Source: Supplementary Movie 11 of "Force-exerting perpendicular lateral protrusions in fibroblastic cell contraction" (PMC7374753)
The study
The authors grow cells on suspended polystyrene nanofibers coated with fibronectin, as a model of fibrous extracellular matrix. They film how cells extend protrusions and whether cells deflect the fibers, which also serve as force sensors, and compare different fiber layouts.

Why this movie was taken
It uses a mixed network in which a crosshatch region (fibers crossing each other) adjoins a region of aligned parallel fibers, so both layouts are in one field. In these frames the parallel fibers run horizontally on the left and the crosshatch is on the right. Single panel, phase imaging in grey, with no fluorescent marker; the thin dark lines are fibers. The cell type is not stated for this movie; the main cells of the study are human mesenchymal stem cells, untreated as far as stated. The clock at top left is in hours:minutes:seconds and runs from 0 to about 2 h 59 min; the frame interval is not given. Scale bar 20 µm. A black arrow may appear; the authors added it.

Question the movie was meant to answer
How do a cell's shape, position and protrusions relate to the fiber layout beneath it, and do any fibers move?

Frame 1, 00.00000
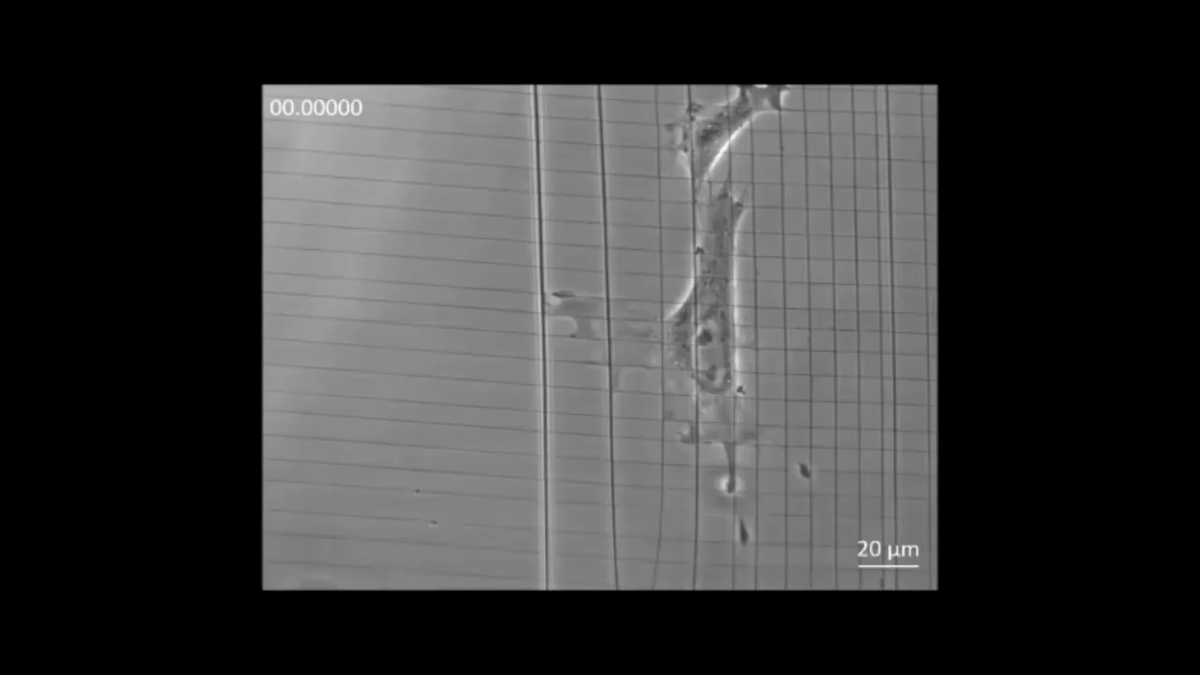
Adherent cells, probably human mesenchymal stem cells, live here on suspended fibronectin-coated fibers, with only open gaps between them. In such cells, integrins bind the fibronectin and cluster into adhesions, actin polymerization pushes thin protrusions outward along or between fibers, and myosin II contracts the actin network against those anchors. Because the fibers can bend, a contracting cell may pull them out of line, so deflection reports force. The movie asks how a cell at the junction of two layouts shapes itself and whether it moves the fibers.

The main cell is already spread and polarized at the edge of the crosshatch. Its thick, granular body, with what is probably the nucleus in its lower half, lies along two neighbouring fibers. Smooth concave edges between anchor points suggest a cortex under tension, as does the arc of the second cell above. The main cell also sends a broad, very thin sheet sideways, about 40 µm over the cross-running fibers to the thick fiber bordering the parallel region, and a shorter one along its long axis. The aligned fibers beyond are still unoccupied and nearly straight. Some fibers near the cell curve, but one frame cannot separate cell pulling from slack left by fabrication.

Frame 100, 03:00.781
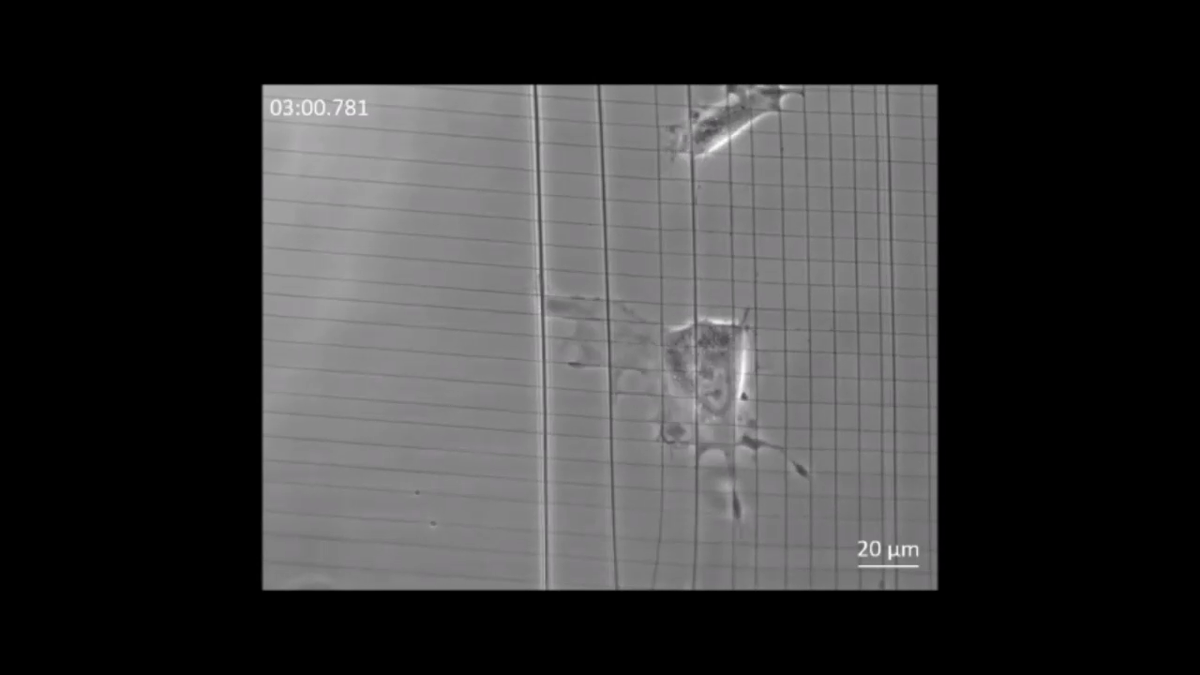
The main cell releases and retracts its upper end along its long axis, while its side sheet keeps hold of the thick fiber. If the clock reads minutes:seconds, this takes three minutes. After a minute of little change, the arm narrows to a taper on one fiber, then its tip recoils about 40 µm within the last minute. Slow thinning then collapse suggests that myosin tension outlasted the adhesions at that end, so the stretched arm snapped back, leaving a short spike on the fiber. The body becomes compact and the nucleus shifts several micrometres away from the released end.

At the opposite end a thin process now links the cell to a dark body along a diagonal, and the side sheet fills in at its outer edge and gains a foothold on a lower cross fiber. The second cell also withdraws its nearby extension; contact-triggered repulsion is possible, but unproven. The fibers show no clear rebound, so their curvature may be mostly slack.

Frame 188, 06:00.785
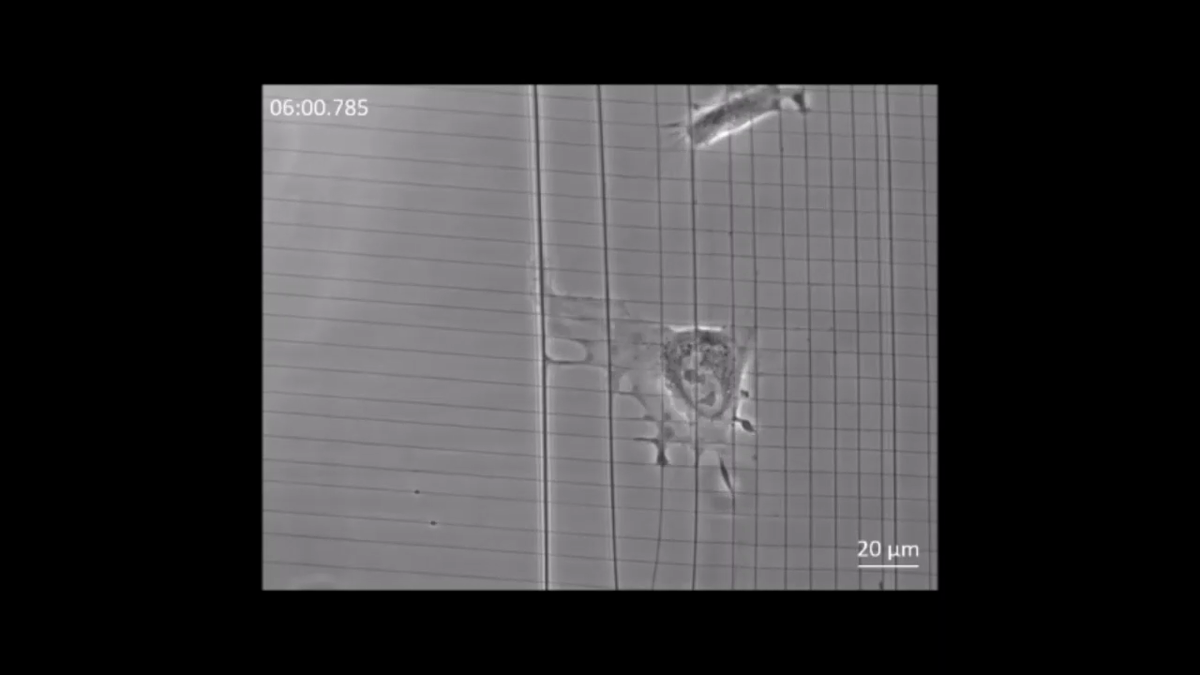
The main cell is shifting its grip toward the parallel region, adding anchors on the sheet side while withdrawing processes from the crosshatch side. A finger that had stopped short of the thick fiber runs along a cross fiber and reaches it within about a minute. It then persists as a second arm, with a smoothly rounded gap between the arms that fits a membrane edge under tension. By the end, the sheet's upper corner also creeps along the thick fiber.

Near the nucleus, a dark protrusion branches at a fiber crossing, copying the lattice, probably because actin growth follows the adhesive lines. On the opposite side, the diagonal process holds for a minute, then retracts roughly 25 µm in two, taking its dark tip along. That corrects my earlier note: the dark body was probably this process's own swollen tip. The neighbouring tip also draws inward, and the body becomes teardrop-shaped. The fibers show no clear deflection, so traction is inferred from cell shape alone.

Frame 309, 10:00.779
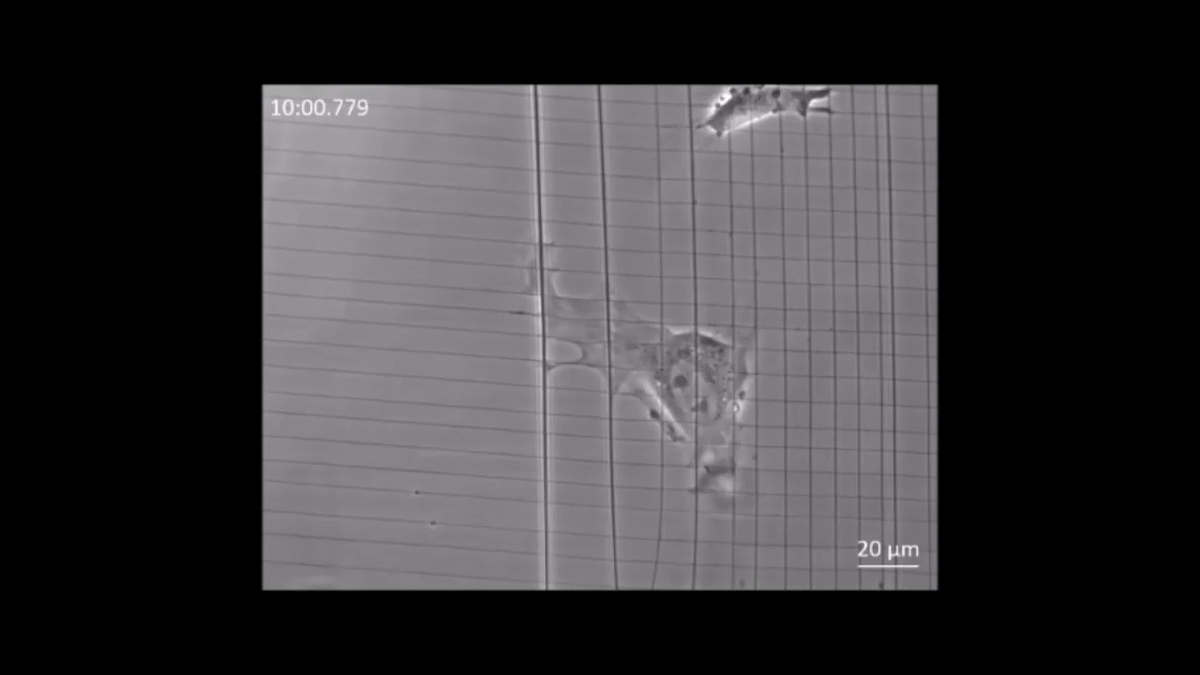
The main cell now makes its first contact with the parallel region, and its body begins to follow. The sheet creeps about 15 µm further up the thick fiber, and thin spikes cross it onto the aligned fibers. One near the lower arm is brief, while another appears later and reaches roughly 9 µm along a single fiber, probably actin-driven probing guided by that fiber.

Behind, the branched process at the fiber crossing loses its side branch, then its dark tip collapses within about a minute, leaving beads on a straight, oblique edge. That fits adhesion release under continuing tension. The lowest spike is replaced by a broader ruffle between two fibers, so the rear is still active.

The cell body flattens and granular cytoplasm spreads into the sheet. Two dark bodies, probably nucleoli, shift 3–4 µm the same way, suggesting that the nucleus is being carried along. The second cell shortens its near tip and forks along fibers at its far end, moving away. No fiber visibly deflects.

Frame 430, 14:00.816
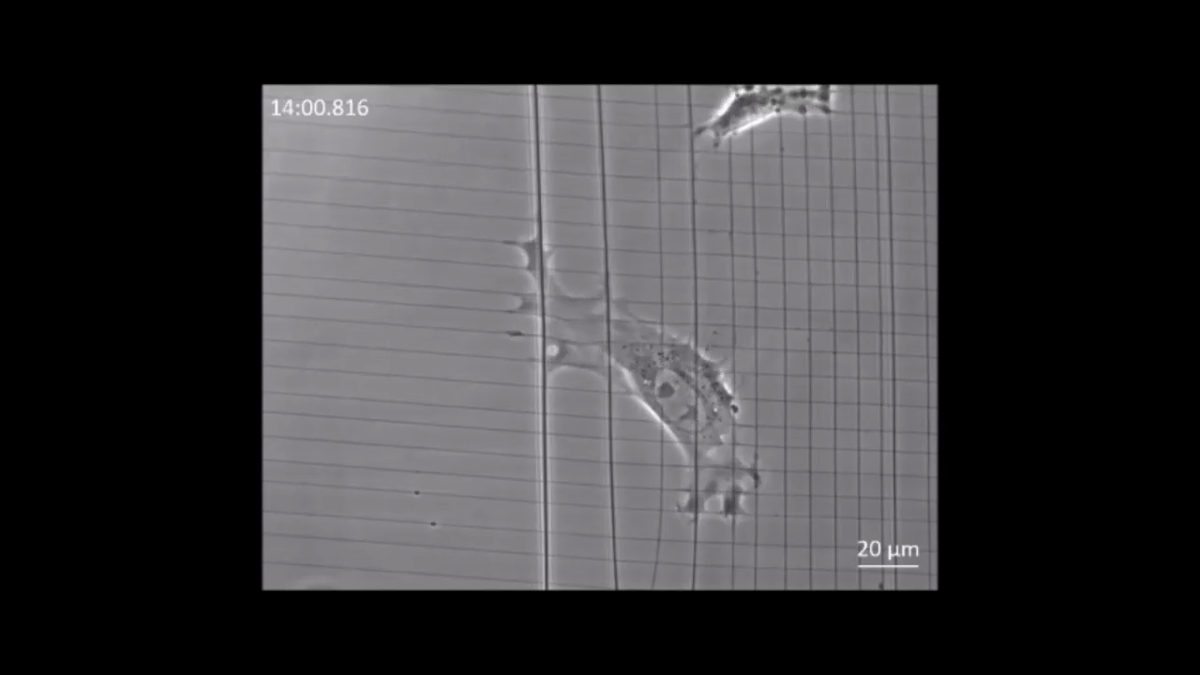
The main cell is stretching between two active ends and becoming an oblique spindle, rather than simply leaving the crosshatch. On the parallel side, the gap between its two arms largely fills by about clock 12, leaving or reopening a small bright hole next to the thick fiber. The earlier spike widens into a tapered finger, and another extends about 10 µm along a higher aligned fiber. The concave edge between them fits membrane held taut between adhesions, so probing probably becomes footholds.

In the crosshatch, the lower ruffle becomes a branched foot, with dark tips on neighbouring fibers and open pockets between. I was therefore wrong to call this end the rear. The flank away from the parallel region pulls inward into a scalloped edge, while the opposite flank absorbs its beads and straightens. The nucleus shifts about 5 µm toward the parallel side and foot, as expected if contractile tension pulls between both ends. Still, no fiber visibly bends.

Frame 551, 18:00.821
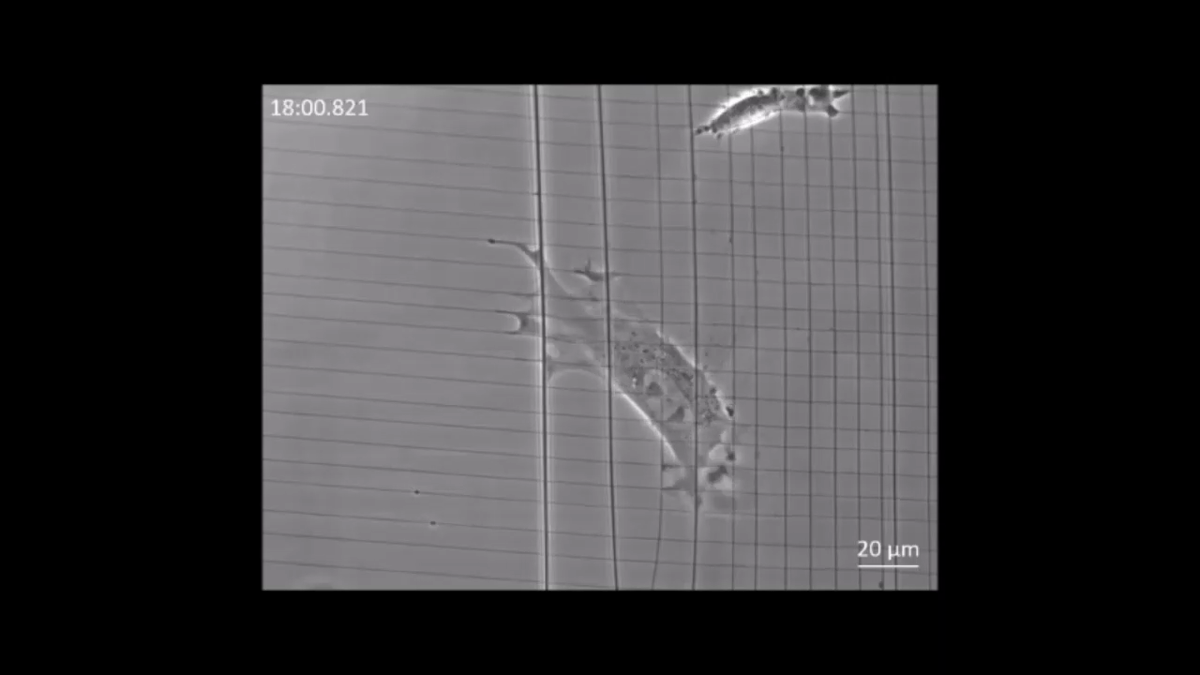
The main cell is strengthening its hold at the parallel-region border while turning over its crosshatch foot. The highest finger lengthens by about 5 µm along one aligned fiber, now reaching roughly 17 µm past the thick fiber with a thin shaft and dark tip. Below it, separate spikes give way to a two-pronged process on neighbouring fibers, with a rounded membrane edge between them, again as expected for a web under tension.

From about clock 16, the cell also sends a process up the second thick fiber, which ends in a branched tip at a crossing. The sheet beside it fills in. Both nucleoli move another 3–4 µm toward the parallel side, so the nucleus probably continues to follow.

In the foot, the dark outer tips shrink and draw inward by clock 18, while two short fingers reach the next fiber on the opposite flank. Adhesions there are probably being exchanged rather than simply lost. The second cell becomes slimmer and smoother. Fibers show no clear deflection.

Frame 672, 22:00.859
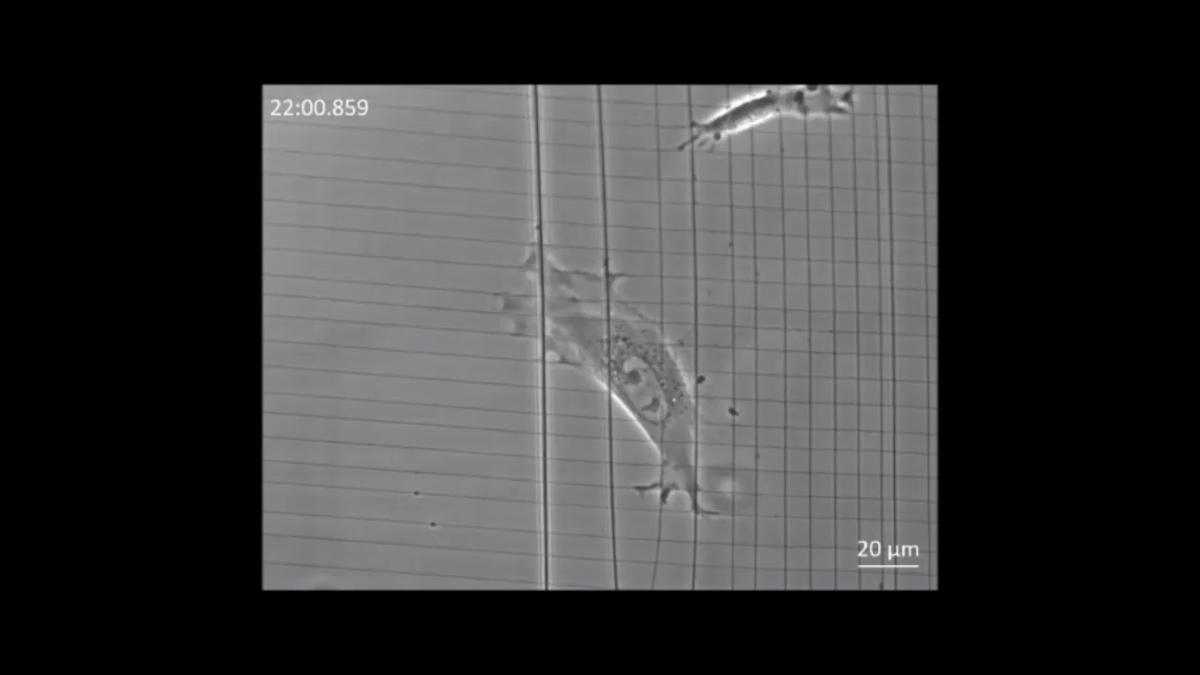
The main cell is pulling its crosshatch flank inward and carrying its nucleus toward the parallel region. The scalloped flank draws in about 12 µm by clock 20, then straightens along a crosshatch fiber. Two dark beads from its edge stay on the fibers, probably membrane torn off where adhesions outlasted the pull. The nucleus now shows a clear oval outline aligned with the cell axis, supporting the nucleolus reading. Both nucleoli advance about 8 µm.

The long finger on the aligned fiber shortens by clock 20 and is gone by 21, so I overstated its value as a grip. Just below, the two prongs become blunt ruffles, while the sheet fills in between the two thick fibers, its upper edge along a cross fiber. The foot loses its outer pockets and narrows to two toes joined by a taut arch. Later, dark spurs follow a cross fiber, so this end keeps probing.

The second cell regrows a forked tip. No fiber visibly bends.

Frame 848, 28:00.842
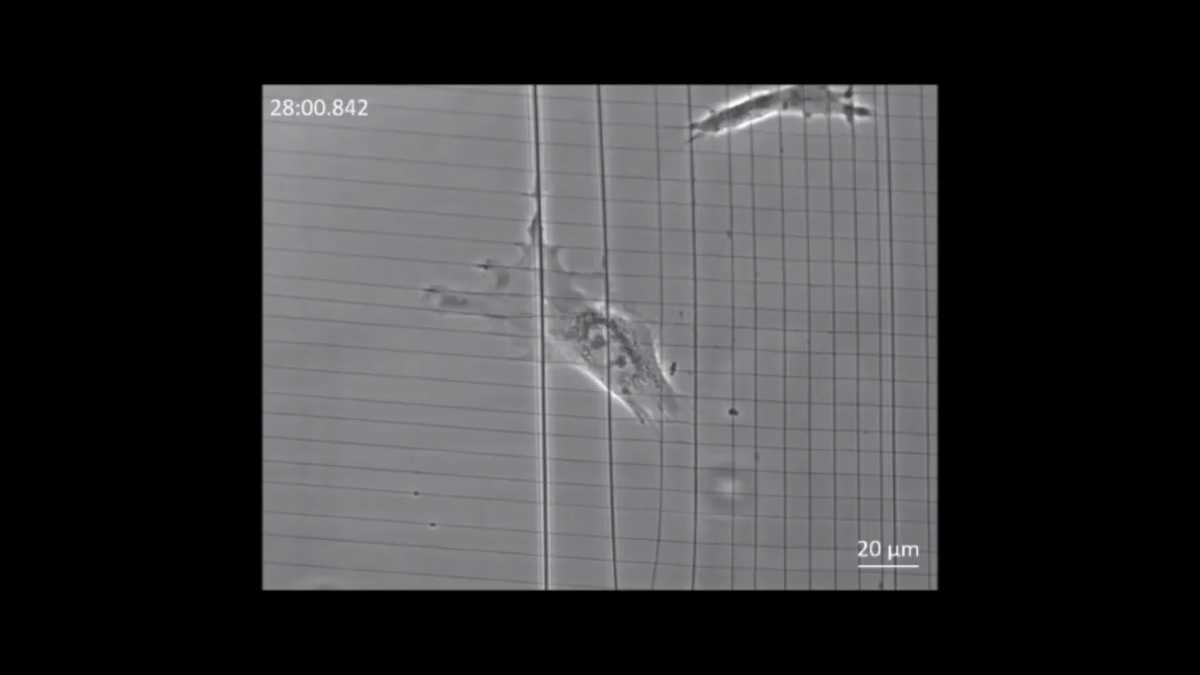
The main cell has let go of the crosshatch foot and is migrating into the parallel region, probably because adhesions at the new front outlasted those at the rear. A foot spur reaches the second thick fiber by clock 24, forming a taut arch, but lets go by 26. The tail then shortens and, in the last minute, recoils about 15 µm. The nucleus, which had advanced roughly 7 µm in five minutes, moves another 11 µm, while granular cytoplasm darkens around it. The body has probably thickened as stored tension was released.

In front, protrusions lengthen steadily along neighbouring aligned fibers, from about 13 to 38 µm past the thick fiber. Thin sheet spans between them, and another process climbs the thick fiber. This growth precedes the recoil, so release did not start it.

One bead drifts about 9 µm toward the cell, so it is probably still tethered, not torn off as I said. The second cell's far tip extends slightly. The crosshatch fibers stay put, but the two aligned fibers under the main fingers have shifted by up to about 1 µm, the first hint that the new front pulls on them.

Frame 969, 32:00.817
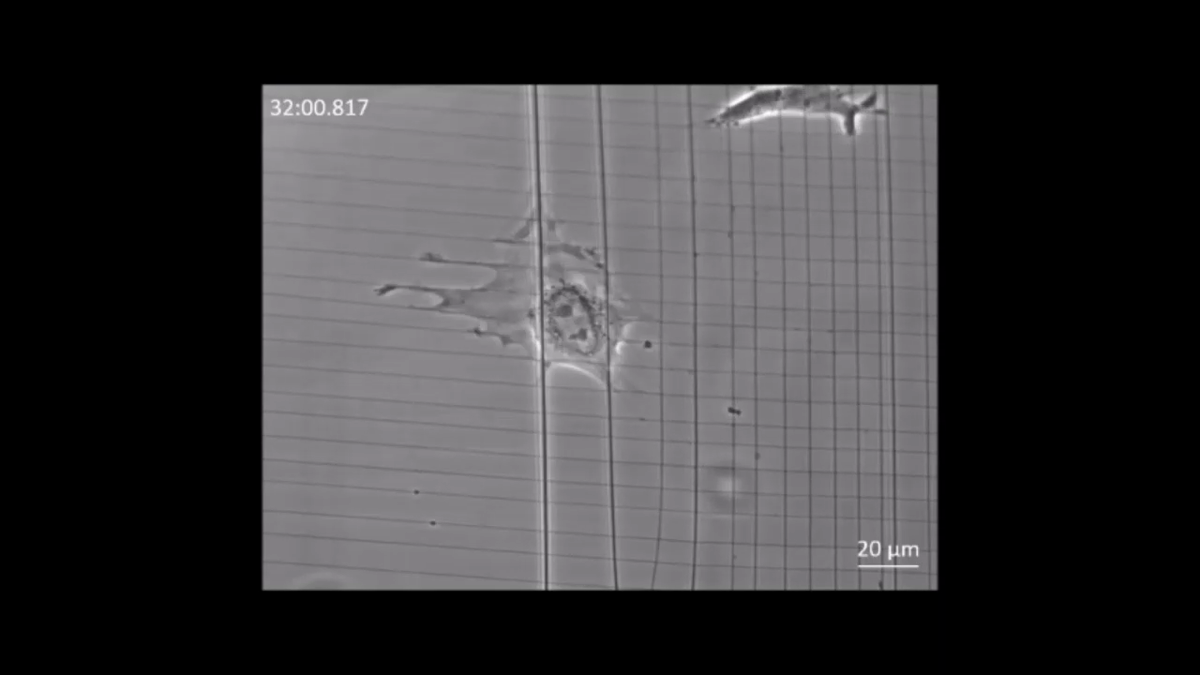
The main cell is pulling its body forward behind an established front, gaining reach on the aligned fibers while giving up its last crosshatch tail. Its two main fingers lengthen by about 15–19 µm, the longer now reaching 53 µm past the thick fiber. The membrane edge between them draws back slightly, so growth is concentrated along the fibers, probably because actin advances where fibronectin offers adhesion.

The nucleoli advance about 15 µm, speeding up in the last minute as the tail recoils some 13 µm to the second thick fiber. That timing suggests the rear adhesions were restraining the nucleus. The nucleus turns more nearly parallel to the thick fibers and now lies between them, so only the front, not the body, has entered the parallel region.

The process climbing the thick fiber withdraws by clock 30, then partly regrows. The moving bead follows the cell another 12 µm, supporting a tether. The second cell shortens its near tip and sprouts a branch along a crosshatch fiber. The aligned fibers under the two main fingers stay displaced by roughly 1 µm, so traction on them is slight but measurable.

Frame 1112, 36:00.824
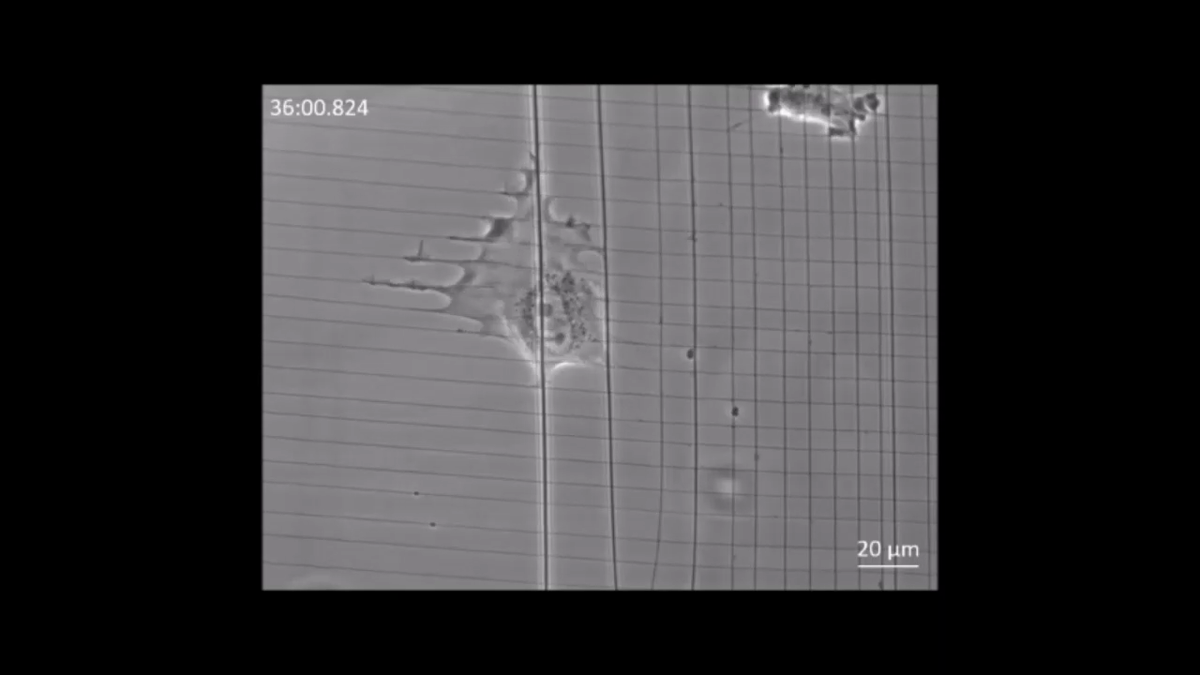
The main cell is bringing its nucleus up to the border fiber while widening its front into a fan. The last crosshatch tail is gone by clock 34. The nucleoli advance only about 6 µm, so nuclear movement has slowed, but the leading one now lies beside the thick fiber. Granules spread around the nucleus as the body probably flattens again.

The process climbing the thick fiber gains about 20 µm by clock 35, then stalls, and fingers appear along successive aligned fibers it crosses. Dark, thickened patches of web develop between some fingers, probably local ruffles. The longest finger gains only about 5 µm, so growth has shifted sideways. The straight trailing flank fits continuing tension.

The moving bead jumps about 15 µm away from the cell within a minute, probably because its tether to the cell broke and a strand behind pulled it back. The second cell retracts its near end about 18 µm and thickens, leaving a thin strand. The fiber under the longest finger returns to its resting line, while its neighbour stays about 1 µm displaced, so the pull is being redistributed as the fan forms.

